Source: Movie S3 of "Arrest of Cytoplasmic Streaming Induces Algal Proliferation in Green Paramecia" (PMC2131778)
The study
The authors use video-microscopy to study cytoplasmic streaming in the ciliate Paramecium bursaria through its cell cycle, and how it relates to the algae that normally live inside the cell. In interphase cells, granules and algae are known to circulate around the cell in a constant direction, a flow that depends on microtubules.

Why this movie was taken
To follow movement inside a dividing cell, especially near the constricted area (division plane) between the two future daughter cells. The cell is from an algae-free strain (the methods list BWKw-4, made with the herbicide paraquat), so no symbiotic algae are present. It was fed carmine powder; the ingested coloured particles serve as markers of movement in the cytoplasm. No drug or pressure treatment is mentioned for this movie. It is a single colour transmitted-light view, without fluorescence. Playback is at 4-fold speed; no clock or scale bar is visible in the frames supplied, and the total real duration is not stated.

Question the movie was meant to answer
How do the carmine particles move in a dividing cell, in each half and near the division plane?

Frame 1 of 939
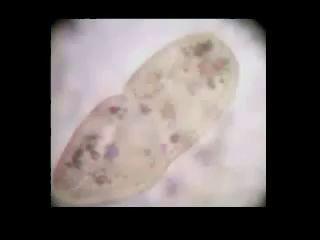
This is a *Paramecium bursaria* cell in the middle of transverse binary fission, which splits the front half (proter) from the rear half (opisthe). The body wall already dips inward on both flanks near mid-length, yet a broad bridge of cytoplasm still joins the future daughters, so the furrow is only partly closed.

Ciliates keep their shape with a stiff cortex of alveoli, basal bodies and cytoskeletal fibres. In interphase the endoplasm inside it circulates in one constant direction, in a flow that depends on microtubules, probably through motors that pull on organelles and drag the surrounding fluid. This streaming spreads food vacuoles and, in normal strains, the symbiotic algae. Here the algae are absent, so the dark clumps are mostly ingested carmine, probably held in food vacuoles, with perhaps some other vacuole contents or crystals among them.

Both halves already hold such markers. Many lie well away from the furrow, in the outer part of each half, and a few sit close to the division plane, where they can test whether flow crosses it, turns back or stops. During division the cell rebuilds its cortical microtubules and feeding apparatus, which might disrupt streaming. A single frame cannot show whether anything is flowing, nor which half is anterior.

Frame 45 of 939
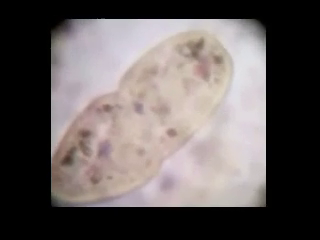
The dividing cell shows no sustained circulation in this stretch: the carmine-marked bodies in both halves largely keep their places relative to the cortex and furrow. The cell and the blurred objects outside it shift together, so most of the apparent displacement is drift of the view, not streaming. Near the division plane, the compact bodies on either side stay in their own half, and none crosses the cytoplasmic bridge.

The sharpest local event is in the partly visible half: a blurred round vacuole beside a pale, elongated strip empties within a few frames near frame 21 and is full again, in the same place, by the end. Sudden emptying and refilling at a fixed site suggests a contractile vacuole expelling water, although one cycle cannot prove it. Near the far pole of the other half, a carmine-rich clump shifts slightly inward, perhaps by jostling or a small change of focus.

The bridge is still broad, so a closed furrow cannot explain the stillness. Streaming may be reduced or stopped while microtubules are remodelled, but the interval may be too short to reveal slow flow.

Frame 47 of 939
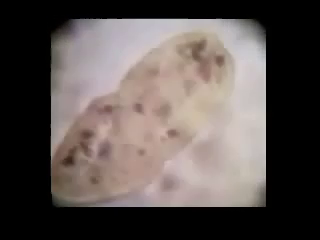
The dividing cell did not visibly change over these two frames. The marked bodies beside the division plane and the clumps near each pole keep their places relative to one another and to the cortex. None crosses the cytoplasmic bridge, and the furrow is no deeper. The broad shift in tint and loss of fine detail also affect the surrounding medium, so they come from the recording, not from the cytoplasm or from carmine moving.

The interval is too short to test for slow streaming, so this stillness adds little to the earlier case for reduced flow. The dark body beside the cortex at the far pole remains in place, so it is probably a real vacuole or inclusion. However, contrast here can change without any movement, which weakens the earlier suggestion that its becoming distinct might reflect transport. Tint alone is also a poor guide to which bodies contain carmine.

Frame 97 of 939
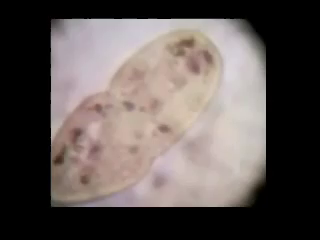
The dividing cell still shows no sustained circulation, but its contents are not completely locked. Near the division plane, the marked bodies move almost exactly with the furrow and the blurred object outside, so drift of the view explains most of their displacement. None crosses the cytoplasmic bridge, which remains broad.

In the partly visible half, the blurred vacuole beside the pale strip empties abruptly again near frame 67 and refills in the same place. This second collapse, about 46 frames after the first, makes a contractile vacuole likely, so water expulsion continues while circulation does not.

In the fully visible half, vacuoles rearrange locally. The carmine-rich clump near the pole becomes more compact, and the body beside the cortex changes from roundish to elongated, probably by turning. A faint mass along one flank creeps gradually toward the furrow. These shifts could reflect weak flow confined to this half, but refocusing, which sharpens the cortex, could account for much of them.

Streaming may be suspended because microtubules are being reorganised. The movement is too small to establish a direction of flow, or a difference between the bridge and the poles.

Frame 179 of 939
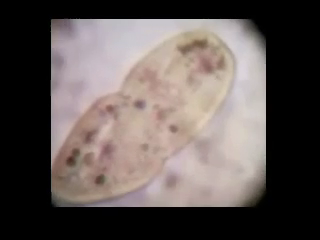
The dividing cell still shows no coherent circulation around either half, but individual bodies now move more clearly through the endoplasm on both sides of the furrow. In the fully visible half a faint reddish body beyond the bridge drifts gradually toward the division plane, and the flank mass spreads inward. In the other half, a round, vacuole-like body moves away from the plane toward its own pole, while its neighbours nearly hold still. This patchiness suggests slow, local transport or jostling rather than bulk flow, which would carry neighbours along together.

The vacuole beside the pale strip empties twice more, near frames 117 and 167, about 50 frames apart, each time refilling at the same site. It is therefore almost certainly a contractile vacuole, and its fixed position argues against the cell rolling. A fainter vacuole near the polar clumps of the other half pulses at nearly the same times, so each half apparently already has a working pump. Energy-dependent osmoregulation evidently continues while streaming is absent.

The compact markers closest to the plane stay almost fixed and none crosses, although the furrow is no deeper.

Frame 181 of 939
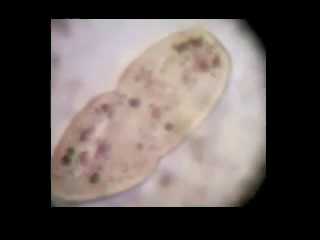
The dividing cell did not visibly change over these two frames. Its cortex, furrow and carmine-marked bodies all shift together by the same amount, along with the blurred object outside and the dark edge of the field of view, so the recording view moved rather than the cell or its endoplasm.

Once that shared shift is discounted, the compact bodies beside the division plane keep their spacing on both sides of the bridge, and none crosses it. The round vacuole-like body and the faint reddish body, which earlier moved relative to their neighbours, show no measurable step here. That is compatible with slow or intermittent local transport, but the interval is too short to show that it has stopped. The furrow is no deeper, and the stillness adds little to the case for weaker movement at the bridge.

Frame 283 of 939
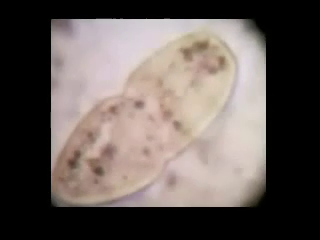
The dividing cell moves material slowly within each half but still shows no coherent circulation and no exchange across the bridge. After discounting drift of the view, a dark body in the partly visible half moves steadily inward from the flank, while a paler vacuole-like body shifts toward it until the two touch. Such convergence fits individual transport or jostling better than bulk flow, which would carry neighbours the same way. Between them and the division plane, the contractile vacuole empties near frames 213 and 259 and refills in place each time; its pulses may nudge these neighbours.

In the other half, the reddish flank mass moves inward and now lines up with other bodies as a loose chain beyond the division plane. Two of these shift slightly poleward, so the reddish body's earlier approach to the plane was not sustained. Weak flow turning back before the bridge could produce this, though refocusing might contribute.

The dark marker on the near side of the plane stays almost fixed. The furrow looks sharper and perhaps slightly deeper on one flank, but the bridge remains broad, so confinement probably reflects loss of streaming, perhaps from microtubule reorganisation, rather than closure.

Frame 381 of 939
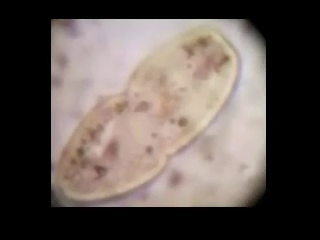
The dividing cell still moves its contents piecemeal within each half, with no circuit around either half and no marker seen crossing the bridge. One carmine-marked body of the partly visible half creeps a little along the flank toward the furrow and ends just inside the cleft. The larger body across the plane from it broadens but barely moves, so the motion is local and not a shared stream.

Deeper in the partly visible half, the dark flank pair loosens into several bodies strung along the cortex. The dark body and the paler one that met it do not part: they overlap as a single angular body, which may mean clumping or simply lying at different depths. Beside them the contractile vacuole empties near frames 307 and 353 and refills at the same site, so its rhythm holds. In the other half, the chain beyond the plane gives way to a diffuse patch, perhaps through vacuole turning or focus change.

The furrow now cuts in more sharply on both flanks and the bridge is slightly narrower, by only a few per cent, consistent with slow cytokinesis. It remains wide open, so suspended microtubule-driven flow is likelier than physical blockage.

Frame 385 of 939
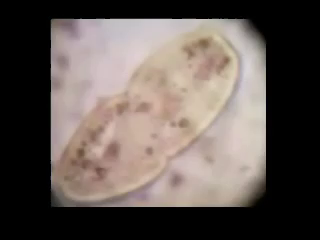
The dividing cell did not visibly change over these four frames. Its furrow, cortex and marked bodies shift together by a small amount, matching the blurred objects outside, so this is drift of the view rather than streaming.

Once that shift is discounted, the body just inside the cleft, its neighbour across the plane and the compact markers at the opposite side of the bridge keep their spacing, and none crosses. Deeper in the partly visible half, the contractile vacuole stays full, between two discharges, and the dark body near it keeps its distance. The diffuse patch beyond the plane changes tint without moving, and fine texture softens along the flank; both coincide with a recording change across the whole view, so they show neither carmine transport nor vacuole turning.

The furrow is no deeper. Such a short interval rules out fast circulation now, but cannot test the slow, piecemeal transport seen over longer stretches.

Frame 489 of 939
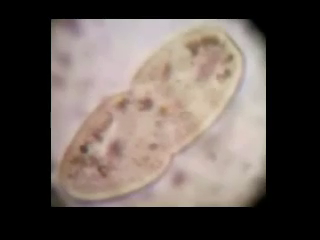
The dividing cell keeps moving material piecemeal and now shows the clearest motion toward the bridge, still without a circuit in either half. In the fully visible half, a tiny dark particle leaves the larger body beside it and drifts almost a tenth of the cell's length toward the division plane, ending close beside it among small granules. It does not clearly cross, but particles can evidently enter the bridge region.

The larger body stays near its flank while paling to a ring, so it is probably a vacuole turning or changing depth. Near this half's pole, a clump stretches along the cortex away from the pole and resolves into two bodies, perhaps through weak local flow, while the adjacent cap of clumps stays put. In the other half, the larger bodies barely move, and the contractile vacuole discharges near frames 401 and 449, refilling in place each time.

The bridge has not visibly narrowed. Residual motor transport or jostling could move small particles while larger vacuoles stay nearly still.

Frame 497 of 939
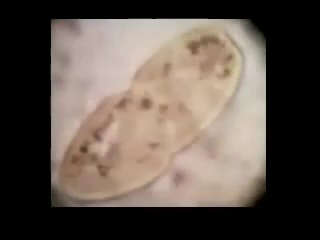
The dividing cell discharges its contractile vacuole in the half opposite the cap: the blurred round vacuole loses about half its contrast within a few frames near frame 495, on the same roughly 48-frame rhythm as before, and is still empty at the end. The dark body nearby hardly moves, so discharge does not stir the endoplasm visibly. Fine texture is also lost across the whole view just before this, but larger bodies stay dark while the vacuole vanishes, so its fading is real.

Otherwise the cell shows no flow and no exchange between its halves over these eight frames. The bodies flanking the division plane keep their spacing, the cap of clumps at one pole stays put, and the furrow is no deeper. The finest granules around the bridge vanish with the lost texture, but the tiny particle that had drifted toward the plane persists as a faint smudge on the cap-bearing side.

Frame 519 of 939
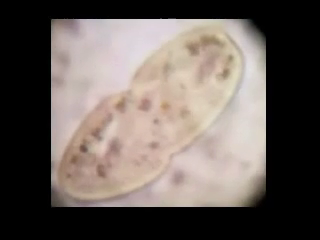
The dividing cell refills its contractile vacuole during this stretch: in the half opposite the cap, the emptied vacuole darkens again at exactly the same site. Osmoregulation therefore keeps cycling while the endoplasm moves only locally, with no circuit in either half and no marker crossing the bridge.

In the cap-bearing half, a tiny dark particle below the body beside the division plane is distinct again. It sits slightly closer to the plane than the smudge it came from, then nearly holds still. A faint neighbour shifts the other way, away from the plane. Larger bodies by the bridge barely move, so a shared stream is unlikely; weak motor pulls or jostling of small granules fits better.

Near the cap, the pinkish mass narrows and the ring-like body fills in, perhaps by vacuoles turning or a slight focus change. The bridge has not measurably narrowed.

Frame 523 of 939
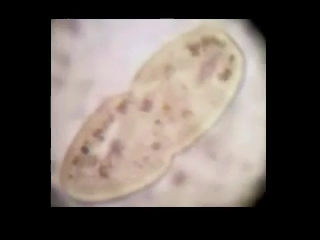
The dividing cell did not visibly change over these four frames. Its cortex, furrow and carmine-marked bodies jump one way and then back together, along with the blurred object outside, so the view was jolted while the endoplasm stayed in place.

Once that shift is discounted, the larger bodies on either side of the division plane keep their spacing, and so does the tiny dark particle near the plane. None crosses the bridge. The refilled contractile vacuole and its neighbours in one half, and the polar cap of clumps in the other, also hold their arrangement, and the furrow is no deeper. Slight paling of a mark along the flank of the cap-bearing half is within the loss of fine texture seen elsewhere.

This again argues against fast circulation at this stage, but slow or intermittent motor-driven transport, or jostling, would be too small to detect in so short an interval. It therefore neither confirms nor rules out the tiny particle's slow approach to the plane.

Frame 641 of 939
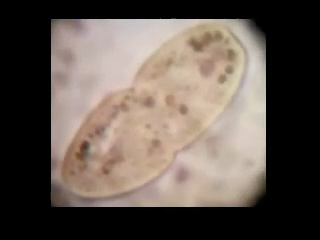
The dividing cell passes a small marker from one half toward the other. The tiny dark particle starts just on the cap-bearing side of the line joining the two clefts, moves in the same general direction throughout, and ends about a twentieth of the cell's length beyond it. A similar granule nearby stays close to the plane, so the two are not confused. The bridge is therefore open at least to small granules.

No shared stream carries it. The large body beside the plane stays put, while two others in the cap-bearing half converge slightly, one edging poleward and one toward the plane. Slow motor pulling on a remaining microtubule could carry the granule, as could a thin local current or wandering.

The contractile vacuole opposite the cap discharges near frames 543, 591 and 637, and is empty at the end. Near the cap, the second pulsing vacuole overlaps the pinkish mass, so part of that mass's rounding up is probably refilling; a cortical clump also resolves into two bodies. The bridge has not measurably narrowed.

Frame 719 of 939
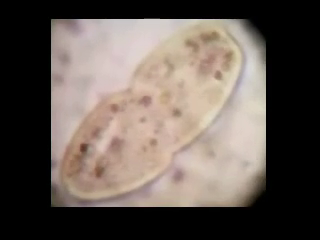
The dividing cell still moves its contents piecemeal, and the tiny marker that crossed the bridge does not travel on into the second half. It slides roughly parallel to the division plane, then turns and edges partway back toward it. Wandering about the plane fits this reversal better than steady transport, although weak flow deflected along the plane, or a motor changing direction, could also do it.

In the half opposite the cap, a carmine-marked body moves poleward along the flank from near the cleft. A deeper clump also shifts poleward, while the dark body beside the cortex stays put, so no common stream carries them. The contractile vacuole there discharges once, near frame 685, and refills in place.

In the cap-bearing half, the two converging bodies separate again, which favours jostling over directed transport for that pair. A cortical body edges poleward, while its neighbour pales to a ring and the pinkish mass spreads, probably through turning, refocusing or the pulsing vacuole beside it. The bridge remains broad, so closure cannot explain the lack of streaming.

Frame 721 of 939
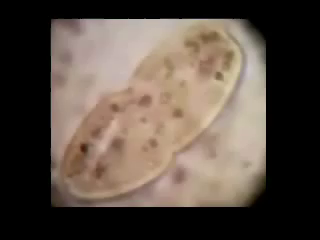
The dividing cell did not visibly change over these two frames. In the half opposite the polar cap, the dark body beside the cortex, the deeper clumps and the vacuoles on either side of the pale strip keep their spacing. The larger bodies flanking the division plane hold their places too, and the tiny marker that seemed to cross the bridge stays where it had stalled. The furrow is no deeper.

Carmine-rich bodies turn browner and fine cytoplasmic texture smooths out, but tint and detail change at once across the cell and medium, so this is a recording change. Within the same step the pinkish mass near the cap looks more compact, so its earlier spreading may also have been partly a recording effect, not vacuole turning.

Fast circulation is again absent, but slow, intermittent motor-driven transport would not show in so short an interval.

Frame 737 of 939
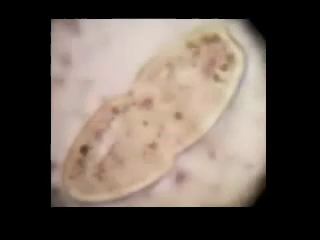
The dividing cell still moves no material in bulk: its cortex, both clefts and the markers beside the division plane shift together with the object outside, so the view drifted. The tiny marker that crossed the bridge stays close to where it had stalled, with no clear onward travel, and the furrow is no deeper.

The clearest event is in the half opposite the cap, where the contractile vacuole beyond the pale strip discharges near frame 733, on its usual rhythm, and is nearly gone at the end. The dark body near the cortex holds its place, so the discharge sets up no visible flow. Water expulsion evidently continues even though circulation has stopped.

In the cap-bearing half, the dark cortical body gradually loses its round outline and becomes notched, while the strip beside it resolves into separate bodies, probably as clustered vacuoles turn or shift slightly in depth. Other faint bodies there fade late, so lost recording detail may contribute to those changes.

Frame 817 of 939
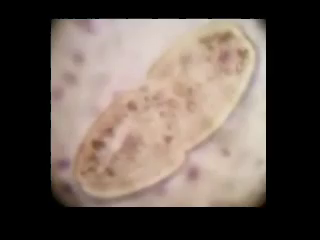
The dividing cell still shows no circuit or bulk stream, and many bodies that appear or vanish now probably change depth. A scatter of fine granules emerges around the bridge as the reddish clump near one cleft breaks up, and objects outside the cell also sharpen, so the focal plane has probably shifted. The large marker on the cap-bearing side pales to a faint ring, while the bodies along the opposite half's flank keep their spacing.

The tiny marker that had crossed the bridge does not continue: it fades but can still be followed, and it drifts back to within a few hundredths of the cell's length of the division plane. Its excursion was therefore a slow wander to and fro, not delivery into the other half. In the cap-bearing half, a dark body gradually moves inward from the cortex and slightly poleward, merging with the pinkish mass as it pales; its cortical neighbour holds its place, so jostling or a local motor pull fits better than flow.

The contractile vacuole refills in place and discharges again near frame 779. The bridge stays broad.

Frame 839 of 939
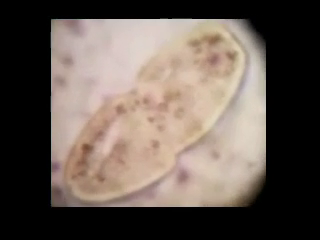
The dividing cell still shows no bulk streaming: both clefts, the cortex and the object outside shift together, so most displacement is drift of the view. Small relative movements remain near the bridge, of only one or two per cent of the cell's length. In the cap-bearing half, the large marker that had paled to a ring edges toward the division plane, while in the other half the dark body near the cleft shifts slightly toward its own pole, which is the same direction. A slight common nudge is therefore possible, but the carmine-marked body beside the opposite cleft moves little, so no broad stream is evident.

The tiny granule near the plane darkens and wavers by a similar amount. The strip of bodies beside the cap's cortex blurs, probably by a small depth change. In the half opposite the cap, the contractile vacuole discharges near frame 825 and is refilling at the end, which explains the fine specks showing within its outline. The furrow has not measurably deepened.

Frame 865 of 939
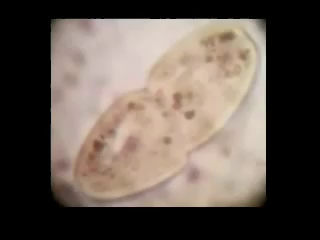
The dividing cell still shows no bulk stream. Much of its internal change is probably optical depth: the large marker on the cap-bearing side of the bridge quickly darkens from a ring to a solid body, while many fine granules near the furrow fade. Its earlier paling was therefore probably not a change in the vacuole's contents. Beside it, a carmine-rich pair gradually becomes distinct, and near the cap a dark body and ring-like vacuoles resolve almost in place. The late browning of the pinkish mass affects the whole view, so it is a recording change.

The dark body near the opposite cleft edges slightly toward the plane without crossing, reversing its earlier poleward shift. Its flank neighbours largely hold their places, so local oscillation or jostling fits better than sustained transport. Deeper in that half, the contractile vacuole refills to a round outline at its usual site, so the pump is between two discharges. The bridge has not measurably narrowed, so closure cannot explain the lack of streaming.

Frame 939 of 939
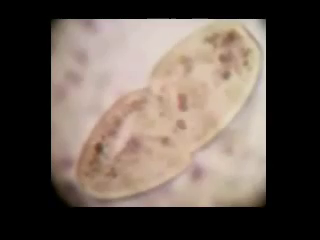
The dividing cell carries one large marker clearly toward the division plane, its strongest movement of a large body near the bridge so far. After discounting drift of the view, the compact body on the cap-bearing side is almost still at first, then moves steadily by about a twentieth of the cell's length until it nearly reaches the plane, without crossing. The carmine-rich pair beside it stays put, so bulk flow or simple rolling explains this poorly. Motor pulling along a remaining microtubule is possible, as is a thin local stream, because the dark body across the plane shifts slightly the same way, toward its own pole. The movement ends with the movie, so whether it would reverse is unknown.

The contractile vacuole opposite the cap discharges near frames 875 and 923 and refills in place each time. Near the cap, ring-like vacuoles darken and rearrange, but changing focus and the second pulsing vacuole there make their paths uncertain.

To the end, neither half shows a circuit and the bridge stays broad. Bulk streaming is therefore probably suspended before closure, leaving patchy, local movement; this movie cannot show the microtubules themselves.

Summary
In interphase, microtubule-dependent streaming circulates the endoplasm of *Paramecium bursaria* in one direction, carrying food vacuoles and crystals (PMC11678095). This dividing cell has no such circuit in either half between frames 1 and 939. Its cortex is already furrowed at frame 1; the bridge narrows slightly, by roughly a tenth at most, by about frame 497, then stays broad.

The cap of clumps at one pole persists, while carmine-marked bodies move singly, slowly and often reversibly. Between 181 and 283 two converge in the half opposite the cap and then overlap. From 385 a tiny granule drifts toward the plane, passes it at about 530–600, reaches roughly a twentieth of the cell's length beyond, then returns close to the plane by 817. Between 885 and 939 a larger body approaches the plane while a nearby pair stays put.

Meanwhile a contractile vacuole in the half opposite the cap discharges 20 times at a fixed site, every 47–48 frames; another near the cap keeps nearly the same rhythm. If the file plays at about 30 frames per second, as the companion movies suggest, this is about 6 seconds per cycle and two minutes in all. Osmoregulation continues while bulk streaming is suspended.

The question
Both halves lack circulation, as the persistent cap (frames 1, 181, 497, 721, 939) and mismatched neighbours show. A companion interphase cell shows a coherent loop and a companion dividing cell almost no displacement; averaged over time, this cell shows no net flow either.

Particles instead shift and oscillate locally. Near the plane this movement is not detectably weaker than elsewhere. One granule crosses and comes back (519–817); no larger body is seen to cross, and no stream toward, across or back from the plane is resolved.

The movie cannot show why streaming stops. Drift, refocusing and lost detail hide finer motion, and the plane's position is uncertain by a few per cent of the cell's length.

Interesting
First, the contractile vacuoles keep regular time while streaming is absent (for example frames 489–519 and 721–737). Arrest is therefore unlikely to reflect a dying or energy-starved cell, and more likely a specific change in the streaming machinery. Confidence is high for the pulsing, moderate for the inference. Counting vacuole periods in the same cell before, during and after division would test it.

Second, flow is absent while the bridge is wide. Streaming arrest may be a cell-cycle switch, not a result of closure. Confidence is moderate that closure is not the cause, low for a switch. Filming single cells from before furrowing to separation, then staining tubulin, would show the order.

Third, the persistent polar cap may be crystals rather than carmine. Alga-free cells of this species hold many, mostly at the rear end (PMC11246328), which would make the cap-bearing half the rear daughter. Confidence is low. Polarised light, in which these crystals shine, would identify them.

